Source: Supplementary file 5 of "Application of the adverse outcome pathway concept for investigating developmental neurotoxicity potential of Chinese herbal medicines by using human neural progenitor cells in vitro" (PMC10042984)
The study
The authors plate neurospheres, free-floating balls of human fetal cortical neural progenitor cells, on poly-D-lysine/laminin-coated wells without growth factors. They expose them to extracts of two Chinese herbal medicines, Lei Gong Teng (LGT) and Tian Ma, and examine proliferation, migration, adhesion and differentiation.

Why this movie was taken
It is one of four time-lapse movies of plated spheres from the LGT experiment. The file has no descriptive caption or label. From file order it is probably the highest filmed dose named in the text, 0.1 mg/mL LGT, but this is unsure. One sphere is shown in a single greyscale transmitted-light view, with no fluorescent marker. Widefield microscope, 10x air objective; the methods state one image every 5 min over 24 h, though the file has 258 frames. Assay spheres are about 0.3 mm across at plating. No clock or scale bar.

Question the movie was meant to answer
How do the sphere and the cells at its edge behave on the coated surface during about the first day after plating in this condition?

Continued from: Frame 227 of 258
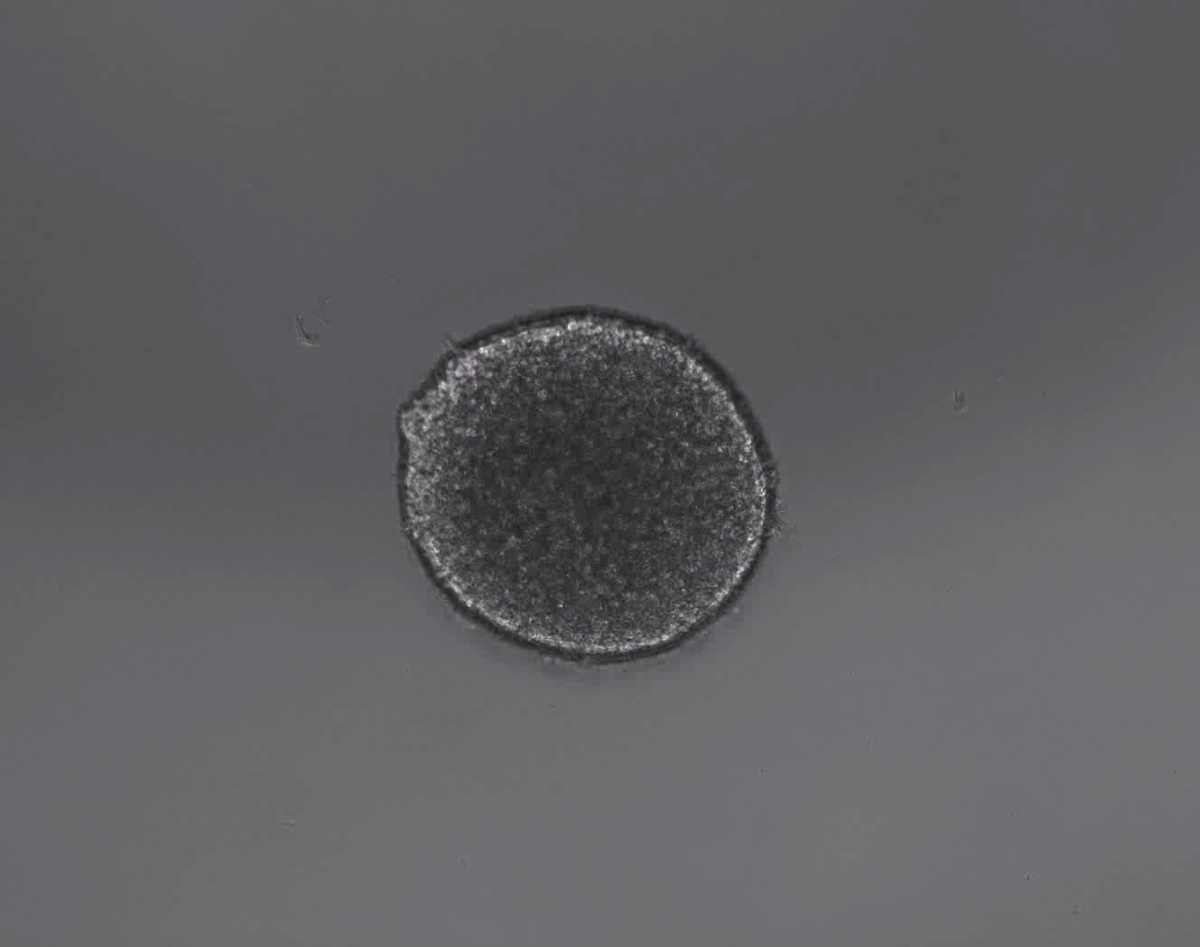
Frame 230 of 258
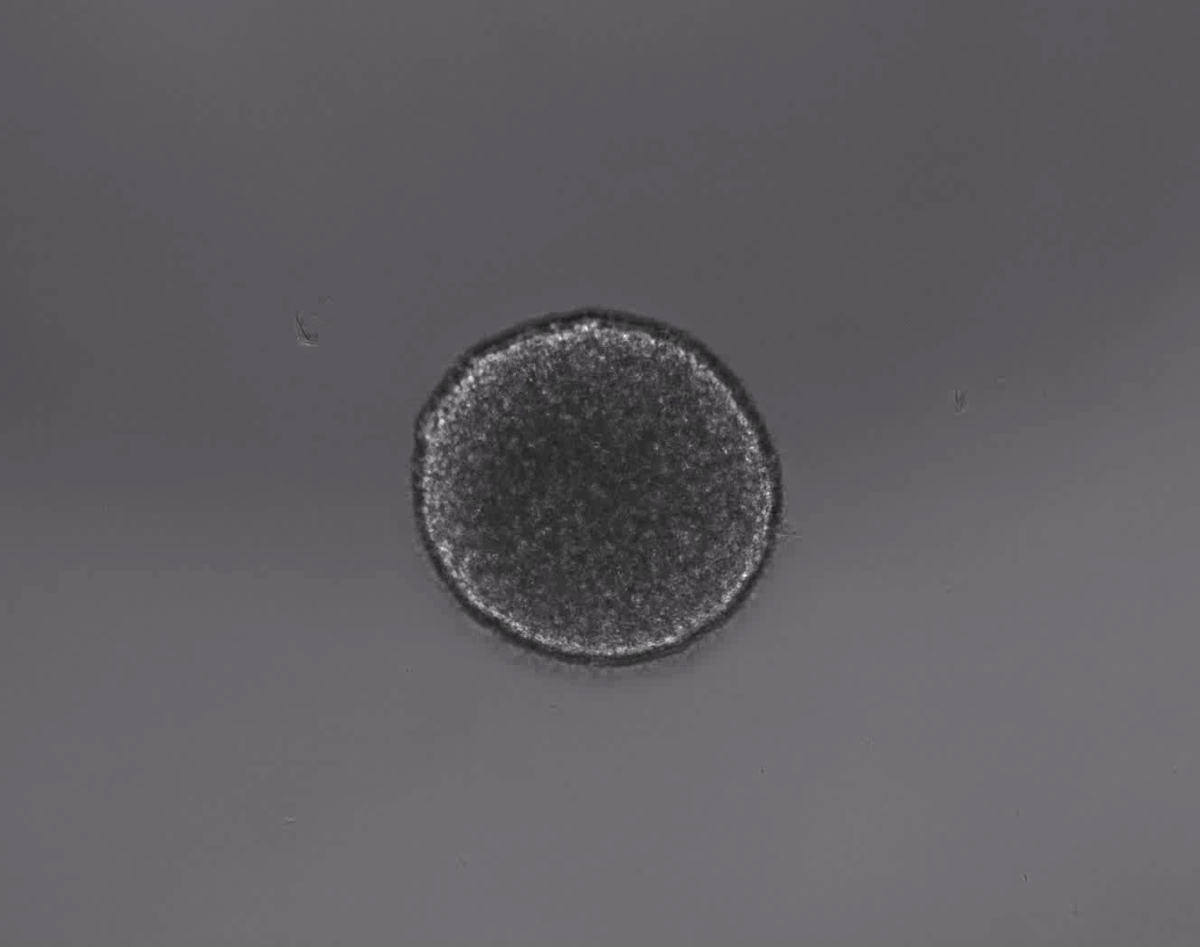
The sphere is relaxing back into a nearly circular ball, as the tissue freed on the flank that had survived finishes its recoil. Over about 15 min (if frames are 5 min apart), that margin retreats by another 4–5% of the sphere's width in successively smaller steps. The nub sinks to a faint corner and the upper stub is lost into the rim. This repeats the fast-then-slow course of the first collapse: elastic snap-back, then probably viscous rearrangement as cohesion and cortical tension minimise exposed surface.

The opposite margin creeps outward about a third as far, so the body still both narrows and shifts. There the last fine tips move out with the rim instead of holding their place. They may be carried along or extending, but they no longer look like a fixed tether.

Short bristles remain on that rim, so some protrusions persist. After many hours on laminin, the cells have regained cohesion at the expense of spreading, without visible migration.

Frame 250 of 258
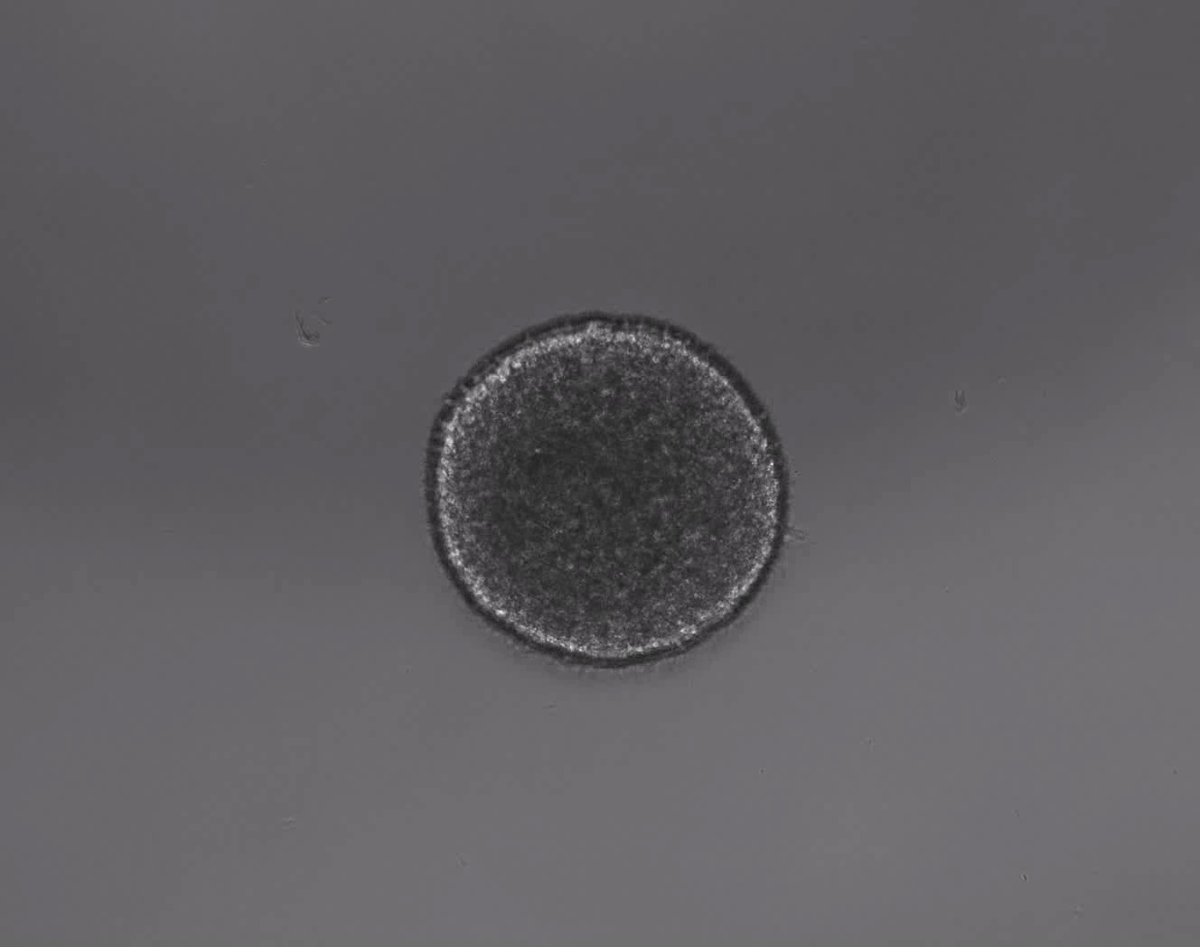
The sphere has settled into its rounded state, and its rim cells are starting to probe again without recovering traction. Over about 1.7 h, if frames are 5 min apart, the last corner on the recently released flank smooths away. That margin retreats by another 3–4% of the sphere's width, mostly in the first half hour or so, while the opposite margin shifts outward about half as far. The body's width stops shrinking within that first half hour, as expected once stored tension has dissipated. Both margins then keep creeping the same way by about 1% of the width, so the ball probably still slides slowly as a whole, with little holding it in place.

Fine bristles become clearer along the released flank, especially its upper part, so actin-driven protrusion probably persists there. They stay short, and the margin behind them remains convex, with no sign of pulling. The small tuft opposite also persists, but its tips have moved outward with the rim, which favours a carried or weakly attached process over a firm anchor. Protrusion without durable grip again fits an adhesion deficit, though an LGT cause remains unproven. No cell body has migrated out.

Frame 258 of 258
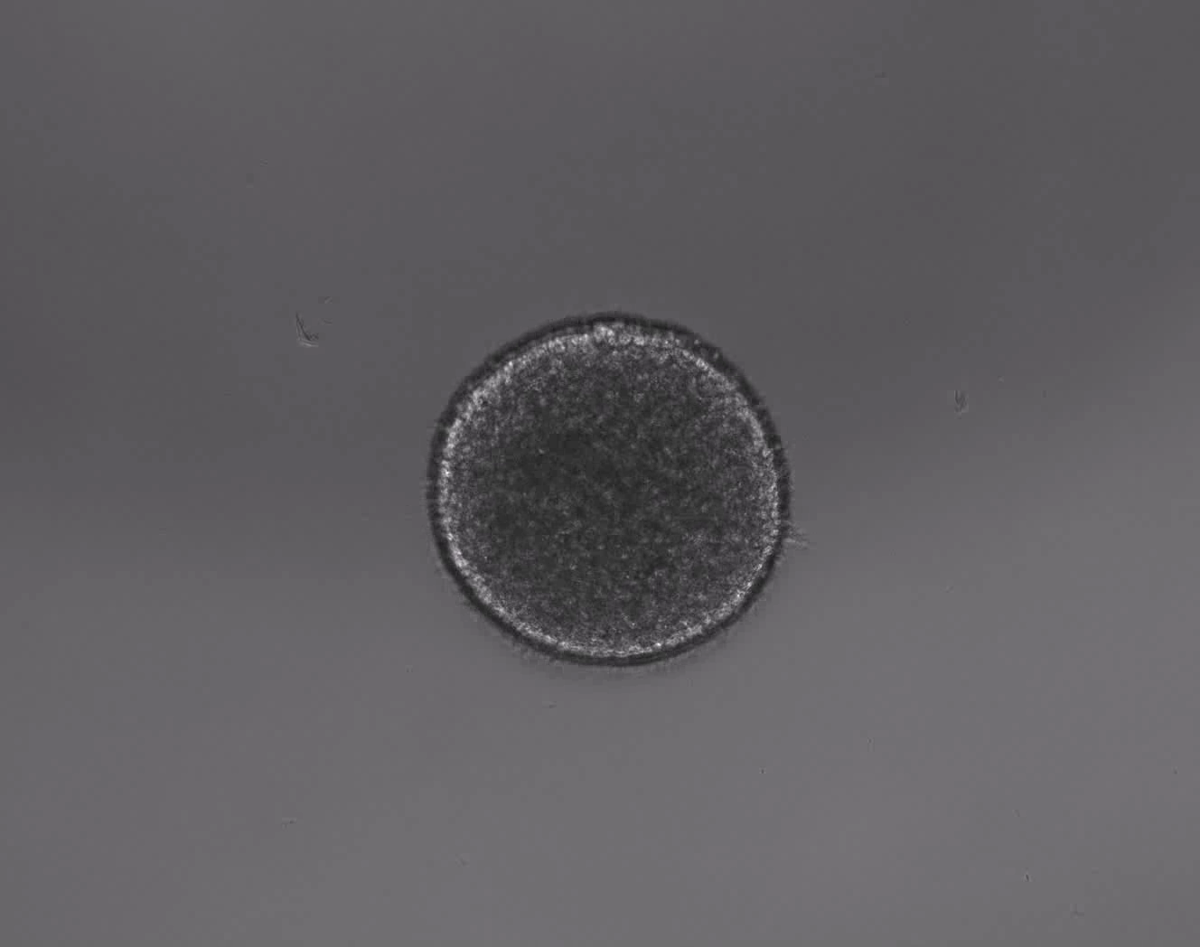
The sphere ends the recording in near mechanical rest, still a compact ball that has built no new lasting grip on the laminin. Over about 40 min (if frames are 5 min apart), the rim stays within about 1% of its place, consistent with the stored tension having dissipated. The small tuft beside the last attached flank persists and splays somewhat, but its reach shows no steady gain and the margin behind it stays convex. Short bristles remain on the opposite rim, so the cells probably still protrude without transmitting useful traction.

Across the movie, the progenitors attached, spread and pulled, then lost their anchors on one flank after the other and rounded up. The rim therefore could form adhesions but not keep them, and no cell body clearly migrated out. In the other three movies of this experiment, two spheres end with a wide corona of separate migrating cells and the third with sparser, cord-like outgrowth, and all three bodies stay attached. A failure of durable adhesion is therefore specific to this sphere among the four. Probable LGT exposure could explain it, but the movies carry no dose labels and show one sphere each, and cell viability cannot be judged from this view.

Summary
Rim progenitors grip laminin, probably through integrins, and pull on a cohesive ball whose cell-cell adhesion and contractility resist spreading. Times assume 5 min per frame. Over the first 3 h or so, the rim extended tufts of processes and drew the ball into a many-cornered, flattening mass. By about 7.5 h (frame 92) some processes had branched, the margins between anchors curved inward and the body covered about a third more area, but the longest anchor had already lost its middle strands (frame 89). Other anchors then failed in turn, each within one frame: the upper corner at about 7.8 h (95), two stretches of upper rim at about 9.3 and 9.6 h (112, 116), the lower corner at about 10 h (122) and the leading stalk at about 10.3–10.4 h (125–126). The tissue snapped back each time. The opposite flank held for about eight more hours, while the freed side built small new tufts that never restored spreading. At about 18.7 h (226–227) that last tether released too. The tissue rounded within an hour or so and stayed a compact, slowly sliding ball until about 21.5 h (258), with only short bristles and one small tuft. No cell body clearly migrated out.

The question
The movie answers this clearly for behaviour and only partly for cause. In this sphere, edge cells attach, protrude and transmit traction (frames 19–88), then lose their anchors flank by flank (89–126 and 226–230). The sphere rounds up without a migrating corona (258). Initial adhesion and protrusion therefore work, while durable adhesion and outgrowth do not. The three sister movies behave differently: two spheres form a broad corona with separate cell bodies, one forms sparser cord-like outgrowth, and in all three the outgrown area keeps rising, roughly three- to fivefold. In other work, untreated spheres on this coating migrate about 0.48 mm in 24 h (PMC2717141). This fits impaired adhesion under a high LGT dose. However, doses are inferred from file order and only one sphere is shown per movie. The movie cannot separate weakened integrin contacts from excess contractility, and it does not show viability, proliferation or cell identity.

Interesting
1. Anchors failed in clusters, each abruptly within about 5 min, after hours of holding. This suggests that load passes to the surviving contacts until they rupture. I am moderately confident, because gaps of over an hour between some failures also leave room for slow weakening. Traction-force microscopy, laser cutting of single anchors, and low-dose blebbistatin or integrin-β1 activation could test it; lower tension or stronger grip should delay collapse.

2. After hours of spreading, the sphere returned to within about 1% of its starting diameter and to a circular outline, recoiling fast and then slowly. The tissue probably behaves as a viscoelastic, surface-tension-driven body, with little net growth. I am fairly sure of the shape recovery but unsure about growth, since the view shows no height. Confocal volume measurements with EdU and caspase labelling, plus micropipette aspiration, would help.

3. Rim cells kept making bristles after detachment, yet these rarely drew tissue outward. Protrusion may be uncoupled from adhesion maturation, or the laminin there may have changed. Confidence is low to moderate. Live paxillin and actin imaging, laminin staining, extract washout and matched solvent controls would distinguish these.

